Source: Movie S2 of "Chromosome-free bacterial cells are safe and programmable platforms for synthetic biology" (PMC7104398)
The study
The authors put the endonuclease I-CeuI, which recognises a 26-bp sequence in the 23S rRNA genes (six sites in the P. putida genome), under a tightly controlled inducible promoter in several bacteria, and examine the cells after induction.

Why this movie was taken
It follows the DNA of bacteria carrying inducible I-CeuI (EilR system, induced with crystal violet). Cells were stained with DAPI (blue, DNA) and placed on an agar slide containing the inducer. Single panel, widefield fluorescence microscope. The methods give one frame every 15 min for about 24 h for the videos in general; this file has 49 frames, so its exact duration is uncertain. No clock or scale bar is seen in the first and last frames.

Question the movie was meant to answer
How does the DAPI signal in these cells behave over time after I-CeuI is induced?

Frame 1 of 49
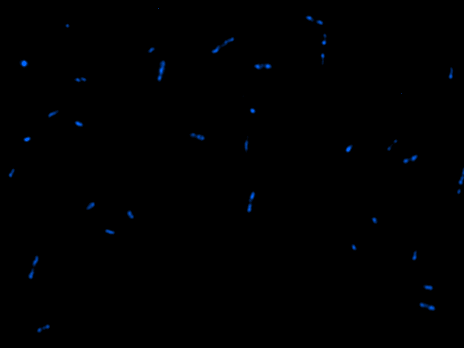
Each bacterium here, most likely *Ralstonia eutropha* (also called *Cupriavidus necator*), folds its genome into a nucleoid, which DAPI reveals by binding DNA. In strain H16 the genome is two circular chromosomes of 4.0 and 2.9 Mb plus a 0.45-Mb megaplasmid [PMC6742796]. The envelope and cytoplasm are unlabelled, so the cell outlines cannot be seen. Normally the cell replicates these circles, moves the copies apart and divides between them, while repair enzymes mend occasional breaks using an intact sister copy as template.

The experiment attacks that safeguard. Crystal violet in the agar should release the EilR repressor from its operator, letting the cell make I-CeuI. The enzyme can cut every copy of the 23S rRNA gene, three on the larger H16 chromosome and two on the smaller [PMC2842291], leaving no uncut template. The authors' group attributes the digestion that follows in *E. coli* to RecBCD [PMC9084601], so the movie asks whether the nucleoids persist, reorganise or disappear.

At this point the cells still hold concentrated DNA. Many nucleoids are paired or two-lobed, some joined by a faint bridge, as expected when sister chromosomes are separating. Others are single compact bodies, and a few are long with several lobes, suggesting multiple genome copies or undivided cells. Brightness varies, probably with DNA content, stain uptake and focus. One frame cannot show whether cutting has begun; later dimming could reflect DNA loss, but also bleaching or crystal violet competing with DAPI.

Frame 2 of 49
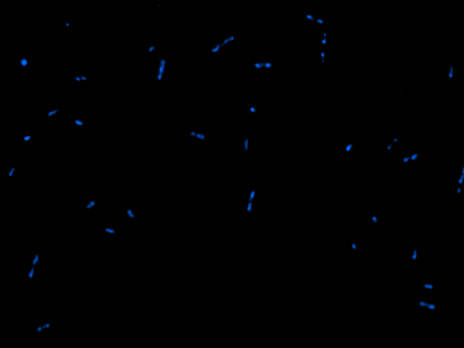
The nucleoids keep their arrangement: each cell keeps its lobes, and sister nucleoids joined by faint bridges are neither further apart nor fused. Most have already lost about 4% of their DAPI signal, too little to tell bleaching, stain loss and early DNA loss apart. One faint bridged pair does the opposite and brightens by about an eighth, perhaps because it is still taking up stain or coming into focus.

This does not show that the chromosomes are intact. Crystal violet must enter the cells and relieve EilR repression, and I-CeuI must then be made, so a lag is expected, and a fall beginning this early probably does not all come from digestion unless induction began before imaging. Even after cutting, a few very large fragments would probably stay packed together by crowding and nucleoid proteins; DAPI would reveal damage only once the DNA was degraded or the nucleoid reorganised. The unchanged spacing also gives no sign of active segregation, though the interval, nominally 15 minutes, may be too short to show it.

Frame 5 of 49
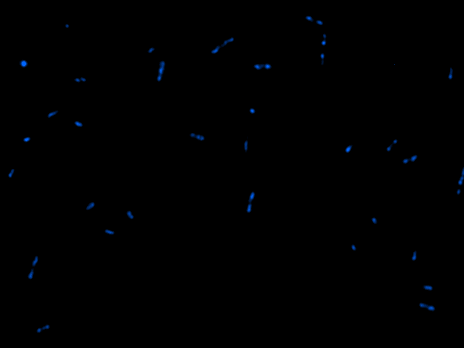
The cells are losing DAPI signal together while their chromosomes hold their arrangement: most nucleoids are now about 17% dimmer than at the start, yet sister nucleoids stay the same distance apart, their bridges persist, and none splits, fuses or lengthens. Bleaching or loss of stain would explain so even a fade, and so would early digestion that began in all cells at once.

The cells are not all alike, however. One faint bridged pair has brightened to about 1.6 times its starting signal without changing its layout, and a few others have hardly dimmed. DNA synthesis on that scale would probably lengthen or split the nucleoid, so continued DAPI entry, or a focus change confined to that spot, is more likely.

If frames are 15 minutes apart, about an hour has passed, probably less than one generation for *R. eutropha*, so the stillness is suggestive but not proof of a block. Segregation may have stalled because I-CeuI breaks block replication forks, or because DAPI, crystal violet or the agar stops growth.

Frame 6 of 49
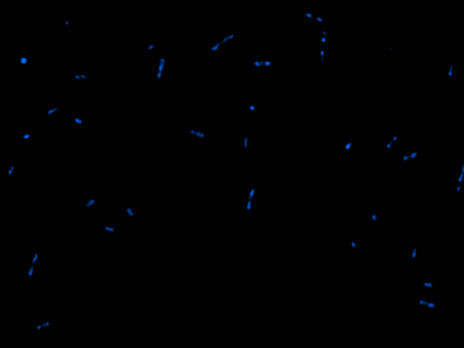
The chromosomes keep their layout over this interval while most nucleoids lose another 5% of their DAPI signal; the faint bridged pair gains a further 8%. Two-lobed nucleoids keep their spacing and bridges, and the whole group shifts together with the stage.

The pace of the fade can be set against known nucleases. A 5% loss from a 7.4-Mb genome would be about 0.4 Mb in a nominal 15 minutes, or roughly 400 base pairs per second, if DAPI signal tracked DNA. Five cuts would give ten ends per genome copy, so each end would need to lose only about 40 base pairs per second. Purified AddAB-type enzymes move at 400 to 2,000 base pairs per second, but in living *Caulobacter* end processing ran at no more than 100 to 200 [PMC5443536]. The fade is therefore far too slow for unchecked digestion from every end, yet well within reach of a restrained nuclease. Bleaching would give the same curve, and DAPI cannot separate intact DNA from DNA that is cut but undigested.

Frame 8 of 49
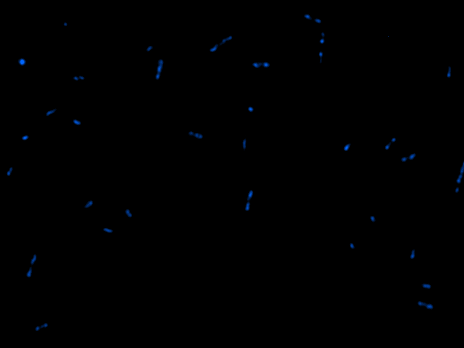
The chromosomes still hold their arrangement, but the DAPI loss is no longer small: most nucleoids have dropped about 10% since frame 6 and now hold about 70% of their starting signal. Sister nucleoids keep their spacing, the long multi-lobed ones gain no lobes, and bridges and lobes dim nearly in proportion.

Most cells fade in step, although they usually differ in how soon they take up an inducer, how much enzyme they make and how many genome copies they carry. That synchrony favours a shared cause such as bleaching or loss of stain, without excluding slow digestion in every cell.

One cell departs clearly. The faint bridged pair now stands at about 1.8 times its starting signal and has stopped rising, with the same spacing. In the authors' *E. coli* without I-CeuI, many nucleoids also brighten early, some more than twofold, so late entry of DAPI is probably responsible; replication would be expected to change the layout.

At nominally an hour and three-quarters, segregation still shows no progress, and DAPI cannot show whether I-CeuI has cut.

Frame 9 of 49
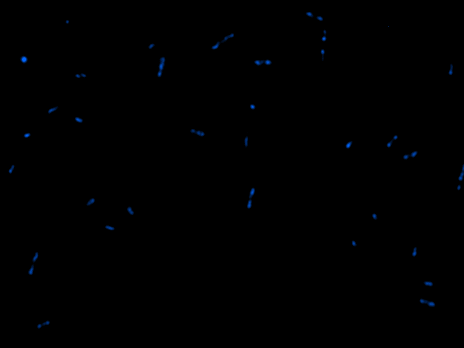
The chromosomes did not visibly reorganise over this interval, while most nucleoids lost a further 5% of their DAPI signal and now hold about two-thirds of it. Each nucleoid keeps its lobes and its spacing from its sister. The step is the same size as the ones before it, so this is a steady decline rather than flicker; only the late-brightening bridged pair has levelled off instead of falling.

The unchanged layout also says something about the cells. In other bacteria, severe DNA damage or blocked protein synthesis often draws the nucleoid into a tighter mass, while a burst envelope lets the DNA spill out as a diffuse cloud. Neither is visible here, so at nominally two hours the remaining DNA appears confined and arranged much as it was. The envelopes are probably intact and segregation stalled. I-CeuI may have cut little so far, or the cut DNA may be going slowly from fragments that stay in place; DAPI alone cannot tell which.

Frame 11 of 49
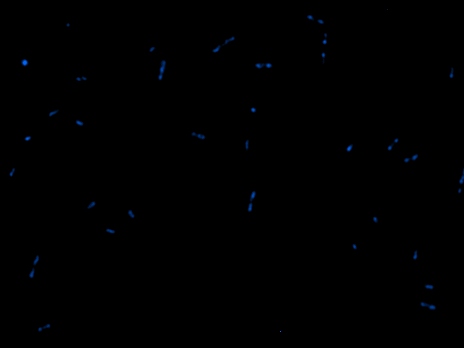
The chromosomes keep their arrangement across two more intervals while all measurable nucleoids dim, to about 60% of the starting DAPI signal at nominally two and a half hours. Sister nucleoids stay equally spaced and no lobe is gained or lost. Even the faint bridged pair, which brightened earlier, has now begun to fall, so stain entry there seems to have been overtaken by the shared loss.

The brightest compact bodies offer a rough comparison. Some may be dead or leaky cells, which could not make I-CeuI; the large round one may not be a bacterium at all. If nuclease digestion were dimming only the living cells, these bodies should hold their signal. They do not: the compact bodies fade nearly as much as their neighbours, and the round body has lost about a quarter, with its saturated core hiding more. That supports a cause shared by all DAPI-stained objects, such as bleaching. Against it, *E. coli* lacking I-CeuI kept its DAPI signal for 77 frames in the authors' own movie, though exposure and inducer may have differed.

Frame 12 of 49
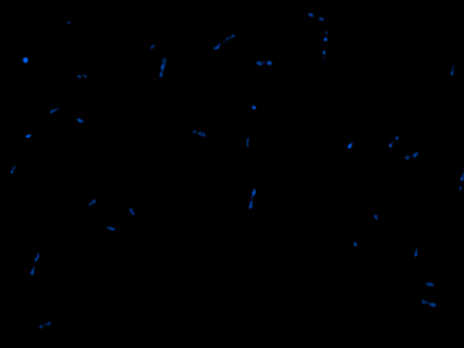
The chromosomes keep their layout over this interval while nearly all nucleoids lose another 5% or so, reaching about 57% of their starting DAPI signal. Sister nucleoids stay at the same spacing and the long three-lobed one keeps all its lobes.

At nominally two and three-quarter hours, the matched fading of lobes also bears on where DNA might be going. Five cuts would leave several fragments from the two chromosomes, and the megaplasmid carries no rRNA locus [PMC2842291] and so should escape cutting. In many bacteria the rRNA genes cluster toward the replication origin, giving some short fragments and one much longer one, and each chromosome region has its own part of the nucleoid. Fast digestion from clustered ends could therefore thin one part first. No lobe visibly thins ahead of its partner, so either the loss is not digestion or it is spread through the nucleoid; a small local loss would be below what DAPI can resolve here.

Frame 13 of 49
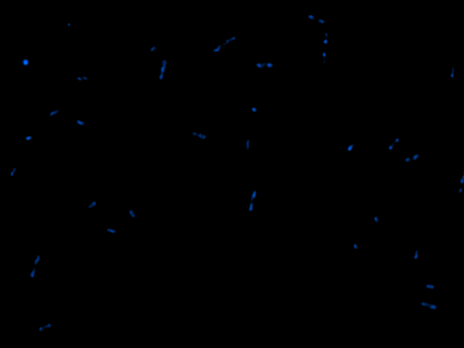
The chromosomes keep their layout again while the DAPI signal falls by about 4%, to 55% of its starting level in a typical nucleoid. Sister nucleoids keep their spacing, and the long three-lobed one keeps its lobes.

At nominally three hours, the steady spacing says less about repair than it might seem. In *E. coli*, a broken locus meets its sister copy at mid-cell and repair between separated sisters takes about 15 minutes, but only that locus moves; the rest of the chromosome stays in position [PMC8443446]. DAPI would not show such local movement. Heavy damage can merge whole sister nucleoids in *E. coli*, and no pair here merges. That would fit few cuts, but also cells too inactive to attempt repair; and because I-CeuI can cut both sisters at the same sites, a search might find no intact template. Segregation remains stalled, with no visible large-scale repair, and the fading does not yet reveal whether DNA is being digested.

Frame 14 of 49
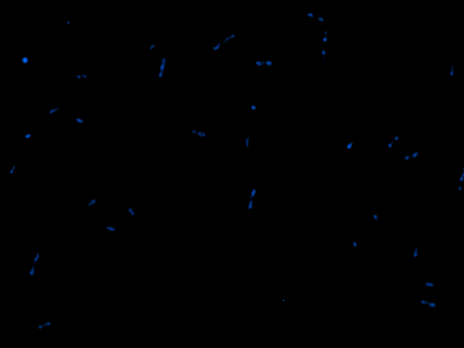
The cells reach about half of their starting DAPI signal, nominally three and a quarter hours from the first frame, with their chromosomes still arranged as before. Sister nucleoids keep their spacing and the longer ones keep their lobes. The loss over this interval is about 5%, as in nearly every interval so far, so it has neither a visible lag nor a sudden onset. If the signal tracked DNA, half of a 7.4-Mb genome would have gone at roughly 300 base pairs per second.

The faint bridges remain but are fading slightly faster than the lobes, to about half against three-fifths. In many bacteria the last DNA to separate is the replication terminus, so the bridges are probably terminus DNA, far from most rRNA genes. Their extra loss is not good evidence that this DNA is being digested first, because signal near the black level of the display is cut off; equally, their survival does not show that digestion has spared the terminus. The tiny bright point away from any cell moves independently of them and does not spread, so it is not released DNA.

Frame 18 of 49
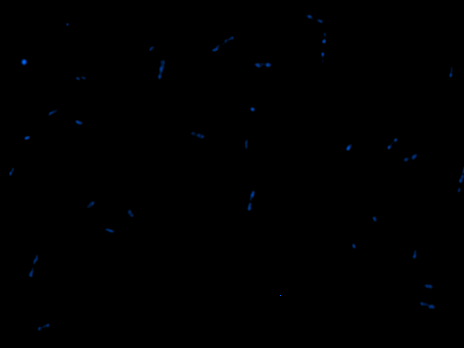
The cells lose another 15% of their DAPI signal over these four intervals, to about 45% of the start at nominally four and a quarter hours, while their chromosomes keep their layout: sister nucleoids neither separate nor merge. Every measurable nucleoid dims, including the bright compact bodies. The weakest lobes, bridges and tapered ends lose proportionately more, but signal close to the black level of the display disappears early, so this does not show that their DNA is being digested first.

A delay in induction is becoming a weaker reason to doubt cutting, since active bacteria would usually have made an induced enzyme by now. These cells may be too inactive to make much I-CeuI, or the DNA may be cut and slowly degraded. RecBCD-type digestion needs ATP, and in *E. coli* it is restrained at Chi sequences, so poorly energised cells could probably hold broken chromosomes for hours. The absence of any step in the fade also means that no single moment of cutting can be picked out from DAPI.

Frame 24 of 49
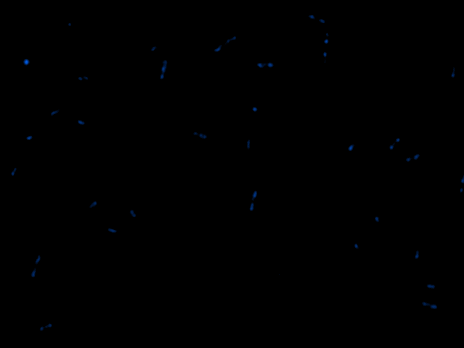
The chromosomes are still held in place at nominally five and three-quarter hours, but the cells have lost nearly a quarter more of their DAPI signal and now keep about one-third of it. The fall is smooth and includes every measurable nucleoid, among them the round body, whose core is no longer saturated and clearly dims. Sister nucleoids keep their spacing, while the dimmest lobes, tails and bridges are close to vanishing.

Several nucleoids look shorter and thinner, but this is probably not compaction. A nucleoid drawing its DNA together should brighten at its core, whereas these cores dim as their faint margins drop out of view. The cells are therefore losing DNA or DAPI fluorescence. The shared course fits bleaching or displaced stain, and it also fits slow digestion in every cell.

No nucleoid has resumed segregation either. A cell that escaped cutting and stayed healthy could probably have produced separated nucleoids by now, so the block appears general, although DAPI, crystal violet or the agar could impose it without I-CeuI.

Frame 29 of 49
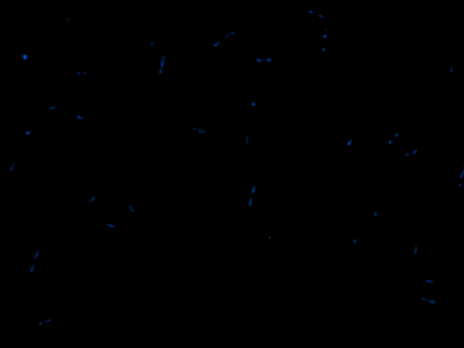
The chromosomes keep their positions through these five intervals, to nominally seven hours, while DAPI signal falls by another 17%, to about 28% of the start. The loss is beginning to slow, and no nucleoid empties ahead of its neighbours. Weak tails and bridges sink closest to the detection limit.

The fixed lobes bear on what cut DNA could do. Many bacterial chromosomes are positioned by ParABS systems acting near the origin, and the smaller *R. eutropha* chromosome encodes its own ParA and ParB [PMC2842291]. After I-CeuI cutting, only the fragments holding such sites would keep that anchor; the others could drift or mix, yet no DNA visibly spreads into the gaps between sister nucleoids. The chromosomes may be largely uncut, loose fragments may be digested where they lie, or the cells may be too inactive for fragments to move: in other bacteria, the cytoplasm becomes glass-like to large particles when metabolism stops. DAPI cannot tell these apart, and faint spread DNA could be below the display floor.

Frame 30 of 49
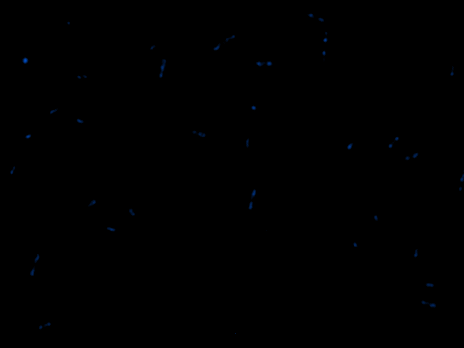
The chromosomes keep their layout over this interval, nominally seven and a quarter hours from the first frame, and the DAPI signal slips by about 3%, to just over a quarter of the start.

The unchanged shapes also bear on ribosome supply. Cuts inside the 23S genes would probably interrupt production of new rRNA, and in *E. coli*, stopping transcription altogether lets nucleoids expand and fill more of the cell. No nucleoid widens or spreads toward its sister here. That argues against a recent, complete loss of transcription, but cells already inactive from the start would look the same, and fading could hide a slight spread.

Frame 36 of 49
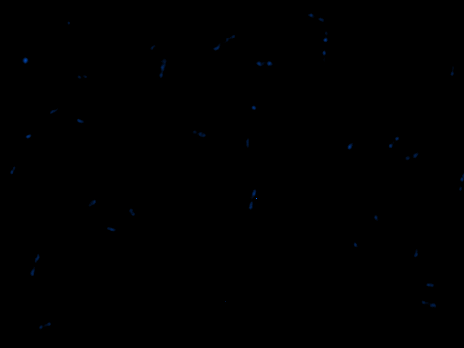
The chromosomes remain in place at nominally eight and three-quarter hours: sister nucleoids keep their spacing and long ones keep their lobes. DAPI signal falls by about 12% over six intervals, to roughly a quarter of the start, so the cells now lose about 2% per interval where early on they lost 5%. The faintest lobes and tails sink further, but no nucleoid empties ahead of the others.

The slowing has several possible meanings. Digestion could be running out of energy or accessible ends; the remaining DAPI could be a pool that bleaches or leaves slowly; or weak fluorescence from other parts of the cell could form a floor. A balance of breaking and repair is less likely to help. *R. eutropha* carries possible relatives of Ku and LigD, which could join ends without a template, but its own end joining gave no edited cells after Cas9 cutting [PMC6011247], and an accurately joined I-CeuI site could be cut again. The bright speck beside the long two-lobed nucleoid moves while the cells stay fixed, so it is not escaping DNA.

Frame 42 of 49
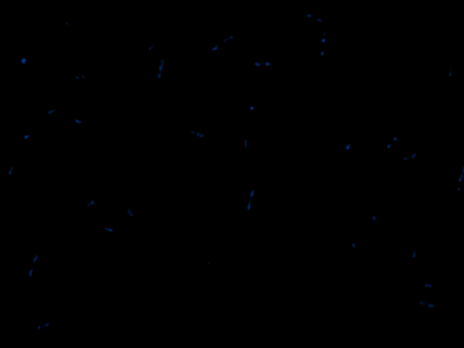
The chromosomes stay in place to nominally ten and a quarter hours, and the fade has nearly stopped: a typical nucleoid loses about 9% over six intervals and now levels off at about 22% of its starting DAPI signal. Sister nucleoids neither separate nor merge, and the multi-lobed ones keep their lobes. Change is less uniform than before, from nearly a fifth lost to none at all.

This levelling off matters for the cause. Simple bleaching removes the same fraction at each exposure, so a fall that starts at 5% and slows to under 2% is not bleaching of one stain pool alone; a resistant pool, a background floor or slowing digestion must be added. Digestion that ran to completion would have emptied the nucleoids, so some DNA probably remains. Uninduced cells exposed the same way would be the decisive control.

Stalled segregation need not mean death. In the authors' *E. coli* movie, cells made mCherry while their DAPI signal fell, and DAPI here does not report metabolism.

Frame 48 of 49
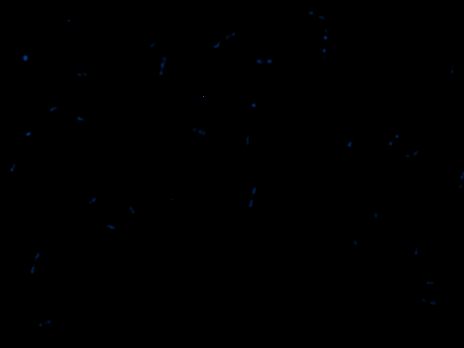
The cells still retain DNA in its starting layout near the end of the record, and a typical nucleoid no longer dims, staying at about 22% of its starting DAPI signal. Sister nucleoids keep their spacing and long ones most of their lobes. Cells toward one side of the field brighten while those toward the other dim. Biology would not be expected to follow position so closely, so a tilt in focus or lighting probably explains it; the softer outlines of several nucleoids agree.

Persisting DNA does not mean a working chromosome. Three cuts in the larger chromosome and two in the smaller would separate most genes from a replication origin and could end inheritance long before the DNA disappeared. DAPI reports remaining DNA, not whether it is joined; separating the fragments by size on a gel would test cutting directly. This movie therefore shows stalled segregation and a large but incomplete loss of DAPI signal, but not its cause.

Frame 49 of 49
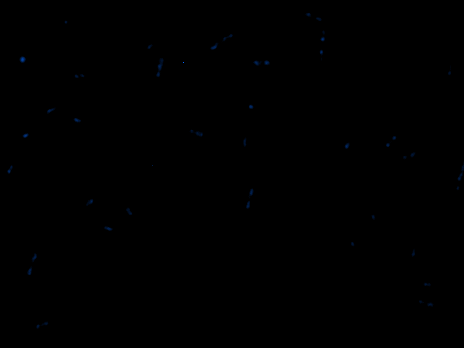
The chromosomes end the movie arranged as they began: over this last interval the paired nucleoids keep their spacing, the three-lobed one keeps its lobes, and DAPI signal moves up in some cells and down in others, with little net change.

Across the full record, a typical cell loses nearly four-fifths of its DAPI signal. The loss starts at once, runs at about 5% per interval to roughly half, then slows to a plateau. The authors' legend for *R. eutropha* reports loss of the chromosomal DNA in 840 minutes, about 147 base pairs per second, which is the whole 7.4-Mb genome. Here faint nucleoids remain, so DAPI loss is not complete in these frames; 840 minutes also exceeds 49 frames at 15 minutes, so the intervals or the endpoint are uncertain. I-CeuI cutting followed by restrained digestion fits the slow decline. Bleaching and stain displacement could supply part of it, although *E. coli* without I-CeuI kept its signal.

The cell bodies are invisible, so the movie shows only that nucleoids stopped separating; some growth or protein synthesis could have continued unseen.

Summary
I-CeuI can cut every 23S rRNA gene on every chromosome copy, leaving no uncut repair template; host nucleases may then digest the ends. DAPI shows the remaining DNA, but not whether it is cut. These bacteria are most likely *Ralstonia eutropha*, with two chromosomes carrying five sites and a megaplasmid carrying none [PMC2842291]. At the start they hold single, paired or multi-lobed nucleoids, some bridged as if caught during segregation. The nucleoids then keep their layout: none visibly divides, merges or spreads. Their DAPI signal falls from the first interval, by about 5% per frame, to 70% by frame 8, half by frame 14 (nominally 3.25 h), a third by frame 24 and a quarter by frames 30 to 36. It then levels off near 22% to frame 49 (nominally 12 h). Most cells fade in step. One bridged pair first brightens to about 1.8 times its start, then fades too. Thin bridges and tails mostly sink from view, partly because weak signal falls below the display's black level, but most lobes remain detectable.

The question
DAPI signal falls by nearly four-fifths in a typical cell and slows to a plateau; frames 1, 14, 30 and 49 show this. The authors' legend for *R. eutropha* reports loss of the chromosomal DNA in 840 minutes at about 147 base pairs per second, against which these frames show large but incomplete loss, and 840 minutes would need longer intervals than 15 minutes. The slow rate fits I-CeuI cutting followed by restrained digestion. *E. coli* lacking I-CeuI kept its DAPI signal over 77 frames, while *E. coli* and *P. putida* carrying I-CeuI faded, which supports a role for the enzyme. The synchrony across cells, the immediate start and the fading of the large round body, possibly not a bacterium, still point to some bleaching or stain loss. The *E. coli* control differs in species, and its exposure and inducer may differ too. Uninduced *R. eutropha*, and cells without I-CeuI given crystal violet, under matched exposure would be decisive.

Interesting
1. One faint bridged pair brightens by about 75% between frames 1 and 8 while its layout stays fixed. Late DAPI entry is likely, since many control *E. coli* nucleoids also brighten early; replication is less likely. Confidence is high in the brightening and moderate in the cause, since focus could contribute. A permeability dye with focal stacks would test this.

2. Sister nucleoids show no further separation from the first frames, perhaps before much I-CeuI could accumulate. DAPI, crystal violet or the agar may block segregation. I am confident in the stillness, not its cause. Phase contrast with a fluorescent nucleoid protein, with and without each agent, would separate these.

3. The fade slows to a plateau instead of continuing at a constant fraction. Digestion could stall, or a slowly bleaching stain pool or background floor could remain; simple bleaching of one pool does not fit. The uneven late brightness is not evidence for differing digestion, because it follows position across the field. Confidence is good in the plateau and low in its cause. Single-cell DNA measurement and a nuclease-deficient strain would test this.

